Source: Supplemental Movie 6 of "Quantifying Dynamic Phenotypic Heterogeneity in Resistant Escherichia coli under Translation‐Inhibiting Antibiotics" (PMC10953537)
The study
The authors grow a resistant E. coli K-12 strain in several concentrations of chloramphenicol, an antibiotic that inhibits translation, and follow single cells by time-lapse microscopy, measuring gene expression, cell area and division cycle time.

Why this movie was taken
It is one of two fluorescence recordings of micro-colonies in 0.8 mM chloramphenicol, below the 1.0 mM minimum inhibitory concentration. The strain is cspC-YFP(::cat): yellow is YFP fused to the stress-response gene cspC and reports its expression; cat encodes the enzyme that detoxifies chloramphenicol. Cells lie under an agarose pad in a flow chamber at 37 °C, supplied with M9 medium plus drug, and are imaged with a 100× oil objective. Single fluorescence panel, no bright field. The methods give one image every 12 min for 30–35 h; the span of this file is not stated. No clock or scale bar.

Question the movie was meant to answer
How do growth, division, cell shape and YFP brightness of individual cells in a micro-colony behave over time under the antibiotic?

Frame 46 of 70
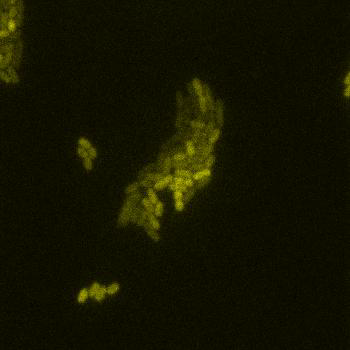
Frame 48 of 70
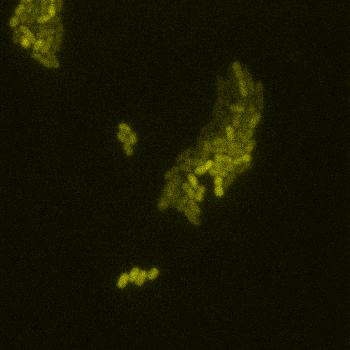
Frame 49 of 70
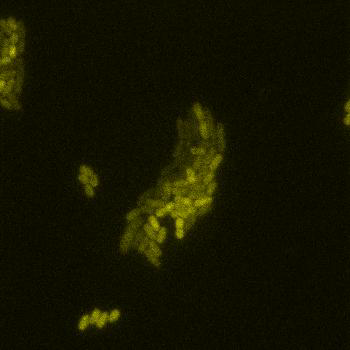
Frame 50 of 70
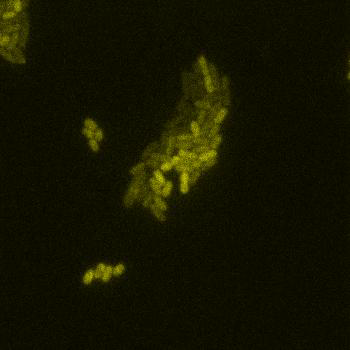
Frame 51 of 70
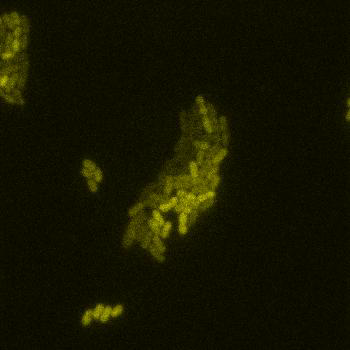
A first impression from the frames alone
A patch of cells fades to near background while its neighbours brighten. Seen: in early frames these cells resemble the rest of the aligned rods. From about frame 50, and strongly in frames 61-70, the patch is a faint, almost featureless sheet with a sharp border against bright short cells, dimmer than the lower fan, whose rods can still be made out. It is not simply a cell set that failed to brighten. Inference: the options are faster-growing long cells diluting CspC-YFP, cells that stopped making reporter, leaky or dying cells losing YFP, or cells in a different focal plane. These imply opposite physiology, so the dim state could be either the fittest or the failing subpopulation.

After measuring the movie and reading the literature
Dim bacteria stayed dim while their neighbours brightened
One patch of bacteria that seems to fade in this antibiotic movie keeps about its starting brightness while the brightest cells of the colony become about three times brighter, a dim and bright split that the authors already report.

What cannot be settled comes first. The movie has no bright field, z-stack or viability stain, and single cells inside the flank could not be followed. Whether they were growing, arrested or damaged is untested. All main-movie statements concern one patch in one colony.

The first reader saw this patch fade to near background while neighbours brightened. The patch is real: late in the movie a dim, blurred flank meets bright short cells at a sharp border. A large fade is not seen. Raw dim-core signal is 27.7 counts in the first ten frames and 28.2 in the last ten, while the colony's bright end rises from 46 to 132. After removing estimated stray light, the distal patch goes from 22.3 to 25.4 and the proximal flank from 23.9 to 24.2. Background is steady.

Some measurements went the other way. One correction gave falls of 12-22% in the dim core and its darkest parts. That mask changes its cell mix over time, and a check of a similar model showed that it over-predicts stray light beside bright cells, but a modest decline remains possible. A simulated 30% fall would have been visible in the outermost file, though that ridge measure may take in brighter cells late on.

Texture did fall. In the paired 0.9 mM movies a smooth fluorescent patch overlies rods visible in bright field, so a featureless sheet need not mean lysis. For the present patch that is inference.

Other movies give mixed support. Both other fluorescence movies of growing colonies have dim cells beside bright ones. In S2 the dim regions do lose about a quarter of their signal as they expand, then partly recover, which fits dilution or changes in exposure. The dormant pair in S4 shows no steady fade.

The simplest account is that these cells stay in the low CspC-YFP state while others leave it. The source paper already reports this: two expression states at these doses, rare bright-to-dim switching at 0.8 mM, a flat dim trajectory and a dim cell that divides three times. It also shows real darkening with recovery in one cell, and lysis of dim cells, so those fates exist elsewhere even if not shown here. Related growth-feedback and neighbour-protection work exists. What is left is the location of one patch, which is a low-interest result.

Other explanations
1) Dilution by growth faster than synthesis. For: a check falls of 12-22%; in S2 the dim-region mean falls 32.4 to 24.5 while the region grows 553 to 2368 px, then recovers to 27.6; S2's lowest 5% falls 31.2 to 17.6, then 25.5. Against: no net fall in the main patch's fixed flank regions. About 20% as a modest contribution.
2) Leaky, dying or lysed cells. For: the paper reports lysis of dim fast cells (Fig S8). Against: no large loss of signal in the patch. No viability test. About 5%.
3) Focus. For: texture falls about 40%. Against: neighbours stay sharp, and intensity is kept. No z-stack. About 15% as a contributor to the featureless look.
4) Rescaling or bleaching. Against: steady background, flat raw dim signal. About 3%.
5) Slow or arrested cells with little synthesis and little dilution. Compatible with all intensity data; a subtype of the low state, about 30%, not a competitor to it.

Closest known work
Nearest: PMC10953537 (source, opened). Same strain, drug and dim/bright coexistence over time. Left as new: only the position of this one patch, not a new biological result.
PMC10988634 (opened, passages): model of tetracycline responses in which growing and arrested cells coexist through feedback between growth and resistance expression. Different drug and reporter.
PMC5189934 (opened, passages): CAT-expressing pneumococci clear chloramphenicol and let neighbours grow. Same drug and enzyme class; two genotypes, no dim patch.
PMC6181935 (not opened, abstract): neighbours alter growth under antibiotic through efflux. A lead only.

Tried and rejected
My earlier claim that S2's dim tip doubles in area at constant brightness is withdrawn: it used a fixed corner box, and the segmented dim region fell. Halo-corrected values for S2 and S5 turned negative once bright cells filled the box and are not used. S4's first segmentation was noise; redone, its cluster varies 84-142 without steady decline, 93-105 late with a last frame at 142; movie scales differ, so it is not compared in brightness. S5's lowest 5% was 21.0, 17.8 and 30.1 raw (early, middle, late), with late values inflated by bright cells. Patch area rises (155 to 368 px) but the mask includes geometry and packing, so it is not used as growth.

